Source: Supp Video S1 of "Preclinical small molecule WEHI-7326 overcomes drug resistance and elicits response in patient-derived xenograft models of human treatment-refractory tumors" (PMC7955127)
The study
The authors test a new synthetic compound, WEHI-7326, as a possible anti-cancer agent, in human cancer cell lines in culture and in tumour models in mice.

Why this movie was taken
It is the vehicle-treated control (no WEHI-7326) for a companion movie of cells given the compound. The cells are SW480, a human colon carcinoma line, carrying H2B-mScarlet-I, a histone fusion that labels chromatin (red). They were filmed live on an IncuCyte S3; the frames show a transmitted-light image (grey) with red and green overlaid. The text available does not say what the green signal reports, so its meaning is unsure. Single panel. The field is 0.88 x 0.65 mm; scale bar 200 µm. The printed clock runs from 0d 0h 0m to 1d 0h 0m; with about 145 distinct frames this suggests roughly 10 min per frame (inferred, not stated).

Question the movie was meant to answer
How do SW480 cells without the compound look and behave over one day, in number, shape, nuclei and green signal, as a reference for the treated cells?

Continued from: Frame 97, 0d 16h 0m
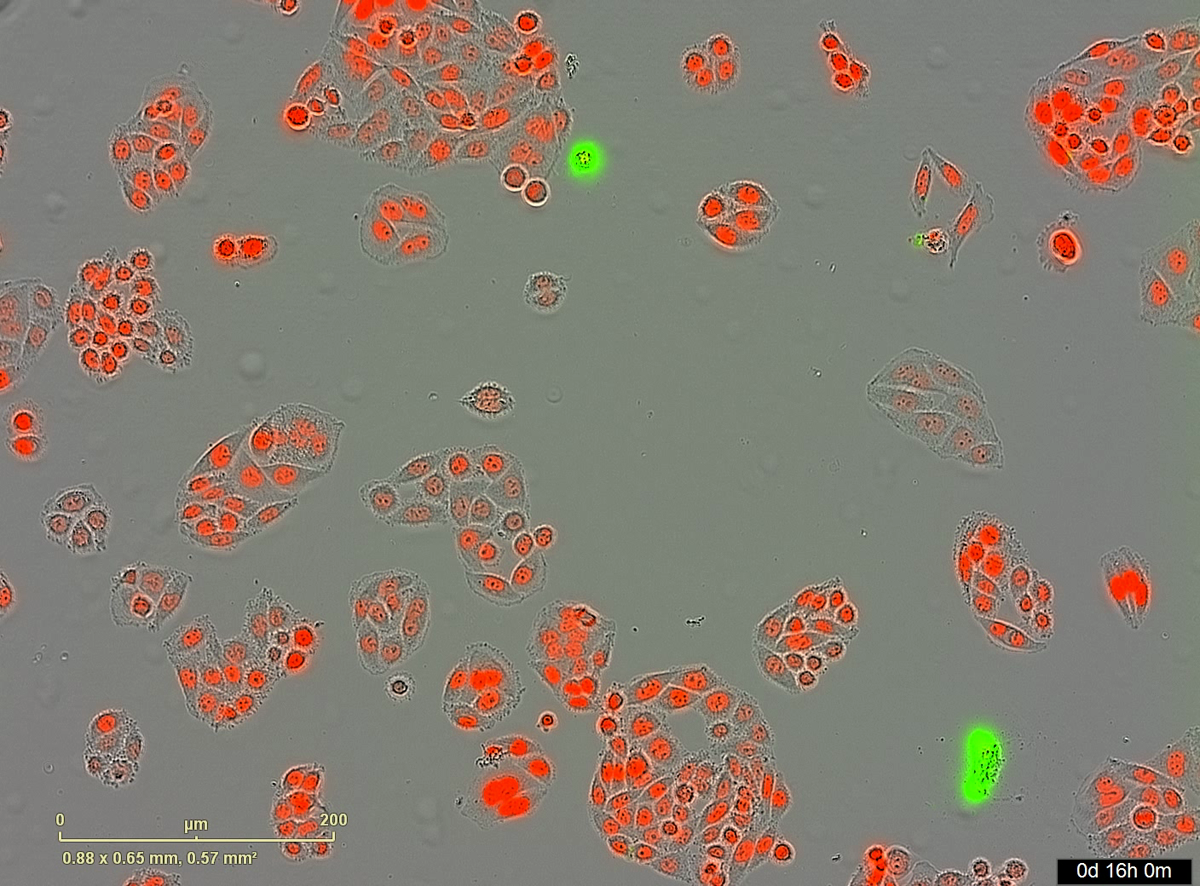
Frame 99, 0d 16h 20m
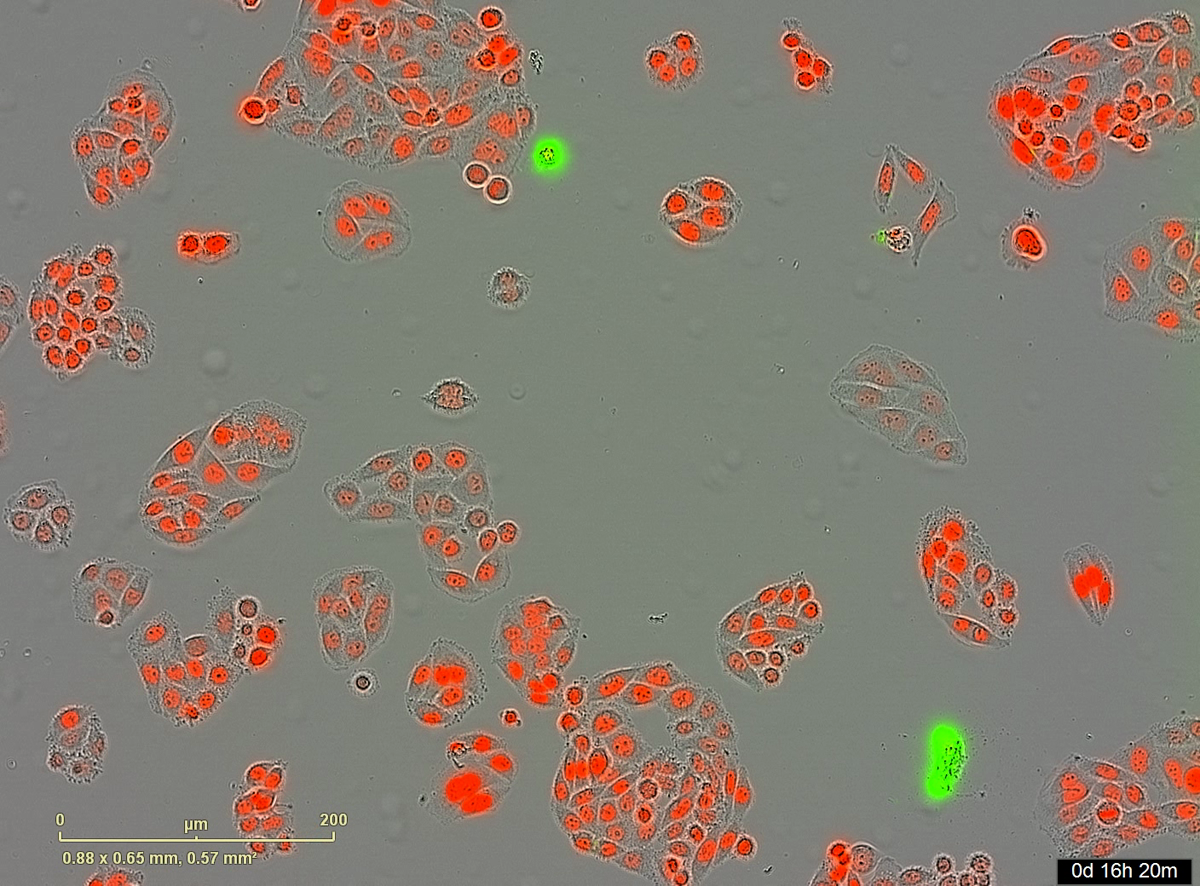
One more SW480 cell is probably entering mitosis. At the upper right of the lower-left colony, beside the small dark round cells and the two cells rich in H2B-mScarlet-I, a spread cell rounds by 16h10 and is a clear sphere by 16h20. This fast pull-in fits adhesion loss and cortical actomyosin tension at mitotic onset, though no metaphase plate is resolved yet. A second flat cell in the middle of that colony is beginning to retract at 16h20.

Daughters go the other way: at the upper island's left edge, one of the two cells born near 15h50 loses its rounded outline and flattens by 16h20, probably as it rebuilds substrate adhesions. The isolated pair left of that island hardly changes. The island's brighter left-edge sphere and the two at its lower edge still have not cleaved, without visible death.

The ragged body beside the giant cell compacts further, then shows a thin process again at 16h20. Such reversible shape changes fit loosely attached remains better than progressive apoptotic blebbing. It remains green-negative. At upper right, the largest of the apoptotic-looking fragments has swollen into a rounded body but keeps some H2B and stays green-negative. No other cell newly turns green.

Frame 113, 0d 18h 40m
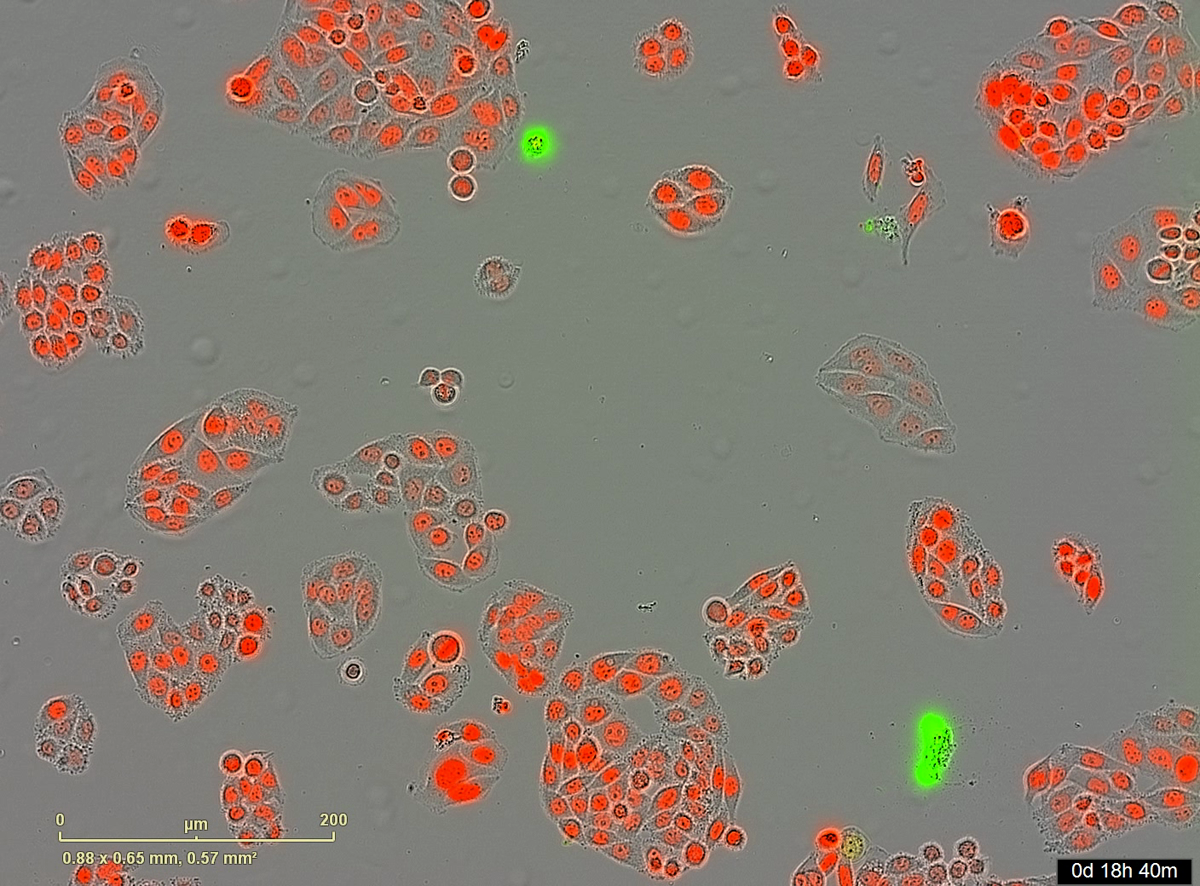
Some SW480 cells are dividing again within this day of filming. The isolated fringed doublet above the central colony stays spread until 17h50, becomes two spheres with chromatin plates by 18h20, and one has cleaved by 18h40. If these are the sisters born near 3h10, their cycle lasted about 15 hours and they re-entered mitosis nearly together.

Two neighbours in the central colony's left arm, the newly rounded cell in the lower-left colony and the bright spindle-shaped pair at right also yield small daughters. Below the central colony, an H2B-rich cell with a broad, probably double nucleus rounds into one large sphere by 18h and holds a single broad plate, uncleaved at 18h40; a polyploid mitosis is likely.

Three cells are dying or dead. The small, compact H2B-rich cell beside the compact colony blebs from 16h30 and is fragmented by 17h, green-negative, as in apoptosis. At upper right, the largest fragment, swollen at 16h30, loses its H2B and turns green by 16h40, and a nearby spindle cell contracts into irregular bodies within 10 minutes by 18h30. A round cell at the bottom edge turns faintly green by 18h20, possibly an early membrane leak.

The upper island's left-edge sphere and the two at its lower edge remain uncleaved and plateless, so simple mitotic delay looks uncertain.

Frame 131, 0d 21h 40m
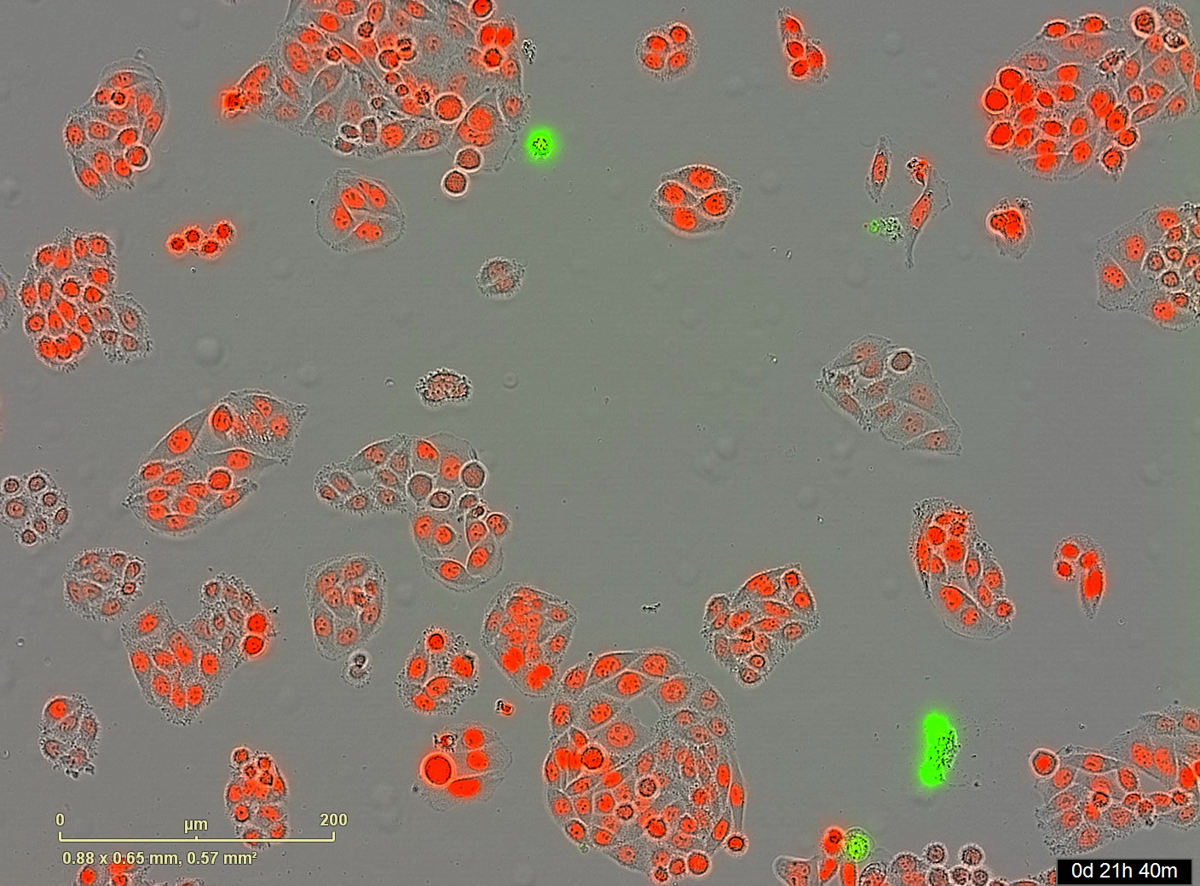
The SW480 cells keep dividing, and large-nucleus cells can enter mitosis too. The H2B-rich sphere below the central colony, which rounded near 18h, cleaves by 19h20 into two angular daughters that settle as two nucleated cells, so a cell with a broad, probably double nucleus still made a bipolar division. The giant cell beside the ragged body, with its bilobed H2B-rich nucleus, rounds into a single large sphere by 20h10; the bright flat nucleus left beside it belongs to a neighbour. It has not cleaved after 90 minutes.

Ordinary divisions stay quick: the left-arm tip of the central colony has a metaphase plate at 20h10 and is two cells by 20h40. The isolated pair left of the upper island becomes four by 20h30, and the fringed doublet's four daughters flatten into a compact colony.

The upper island's left-edge sphere, round for about eight hours without a visible plate, becomes ruffled and irregular from 21h10. It keeps its H2B signal and stays green-negative, so it may be dying or trying to spread again. The bottom-edge cell instead intensifies from faint to strong green over about three hours, as its H2B signal fades, consistent with progressive membrane leakage.

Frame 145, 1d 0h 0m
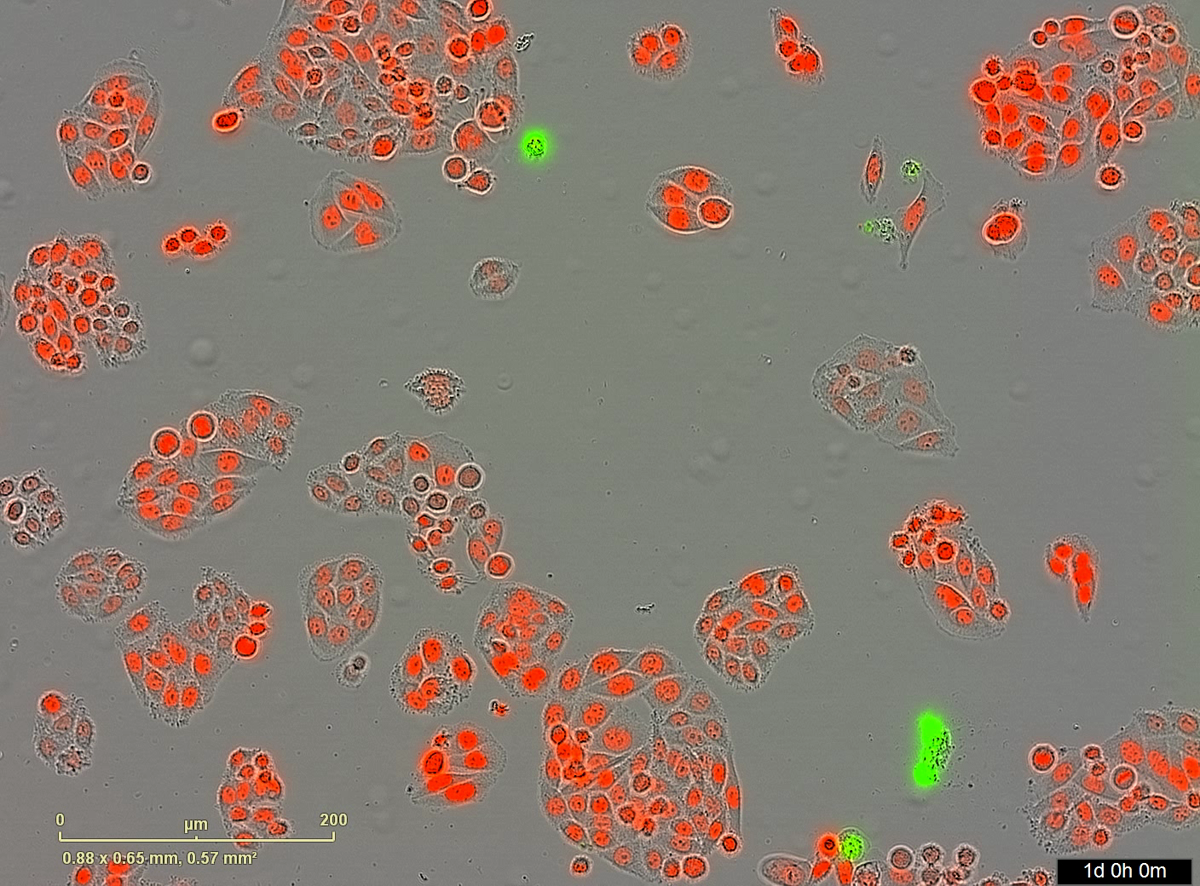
The untreated SW480 cells end the day still dividing, with only a few deaths. In the elongated left-hand island, one rounded cell is two daughters by 22h, and these flatten within about an hour. Two neighbours round by 22h30 and 22h50 and remain uncleaved at 24h. In the right-central colony, two rounded cells divide by about 22h20 and 22h40. In the far-left colony, a metaphase plate at 23h10 gives way to daughters by about 23h40. The giant sphere finally cleaves between 22h10 and 22h20, after about two hours, and its progeny respread, so its long mitosis was a delay, perhaps from slow alignment of extra chromosomes.

The contracted bodies beside the upper-right spindle cell swell into a smooth ball by 23h30–23h40, then lose H2B signal and begin to turn green by 23h50, more than five hours after contraction. This again fits late membrane rupture, although the reporter is unidentified. The upper island's left-edge cell becomes a compact, smooth oval, keeping its H2B signal and staying green-negative, so its fate is open. One of the two lower-edge spheres roughens from 23h and is angular by 24h, as if re-attaching without having divided.

As a reference, this control combines sustained, asynchronous proliferation with variable mitotic timing and occasional death.

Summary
SW480 cells grow as adherent islands that enlarge by asynchronous division. A flat interphase cell rounds, condenses its chromatin, often showing a metaphase plate, then cleaves, and its daughters respread. The clearest sequences run from 4h10 to 5h, when plates give way to daughters within 10–20 minutes. Such timing fits checkpoint release and APC/C activity, known from other work but not visible here. Rounding to cleavage takes about 50 minutes in one cell (14h50–15h40), about two hours in a giant cell with a bilobed nucleus (20h10–22h20), and almost four hours in a central-colony cell that holds its plate and still yields two cells (5h40–9h30). In the lower-central island, large neighbours round from about 8h, divide, and leave a gap that shrinks over the following hours. A few cells die. The isolated lower-right cell, with about four nuclei, collapses at 6h30 and ruptures at 10h50; others fragment at 11h30, 16h30–17h and 18h30. At 24h the islands are more crowded, and division continues.

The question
The movie answers largely. Untreated SW480 cells increase clearly: an automated count of nuclei in the shared field goes from about 130 to about 230, approximate because crowded nuclei merge, and the small right-central colony goes from four cells to about eleven. Most are flat and closely joined, with smooth oval nuclei; rounding is usually brief. Some have large or multiple nuclei from the start, so these cannot be blamed on a compound. Green-positive cells or remnants stay few: one from 0h, then others by 10h50, 14h40, 18h20 and 23h50. Green marks late death poorly as a count, since one fragmented cell (17h) is still green-negative at 24h, and the reporter is unidentified. In the companion treated movie, by contrast, many cells are already round at 9h50 and fragments accumulate by 24h.

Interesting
1. Lineages that can be followed cycle fast. The isolated doublet born near 3h10 divides again from 18h30, about 15 hours later, and four far-left cells born at 2h20–2h50 from two neighbours have become eight by 24h, with new divisions from 15h50. Yet the whole field grows only about 1.75-fold in a day, a doubling time near 30 hours. Probably many cells cycle slowly or pause, though choosing lineages that divide twice favours fast ones. Automated tracking of every nucleus, with a FUCCI reporter, would test this.

2. Dying cells rupture in a fixed order. In the lower-right cell (10h50), two fragments at upper right (14h40 and 16h40) and a second cell's remains (23h50), the body swells, then loses H2B signal and gains green within one or two 10-minute frames, three to five hours after breakup in the fragmented cells. This resembles secondary necrosis, in which apoptotic cells that are not engulfed permeabilise their membrane (PMC8720079). The order is sure, the mechanism is not; a bottom-edge cell instead turns green gradually over hours. Annexin V, a caspase reporter and an impermeant dye filmed together would separate the steps.

3. Two neighbours at the upper island's lower edge round near 14h and 14h40 and never divide; neither shows a metaphase plate, and one roughens and becomes angular from 23h. They may be arrested in mitosis, one perhaps slipping out, or merely poorly attached; I am unsure which. Cyclin B imaging, phospho-histone H3 staining and an MPS1 inhibitor could distinguish these.

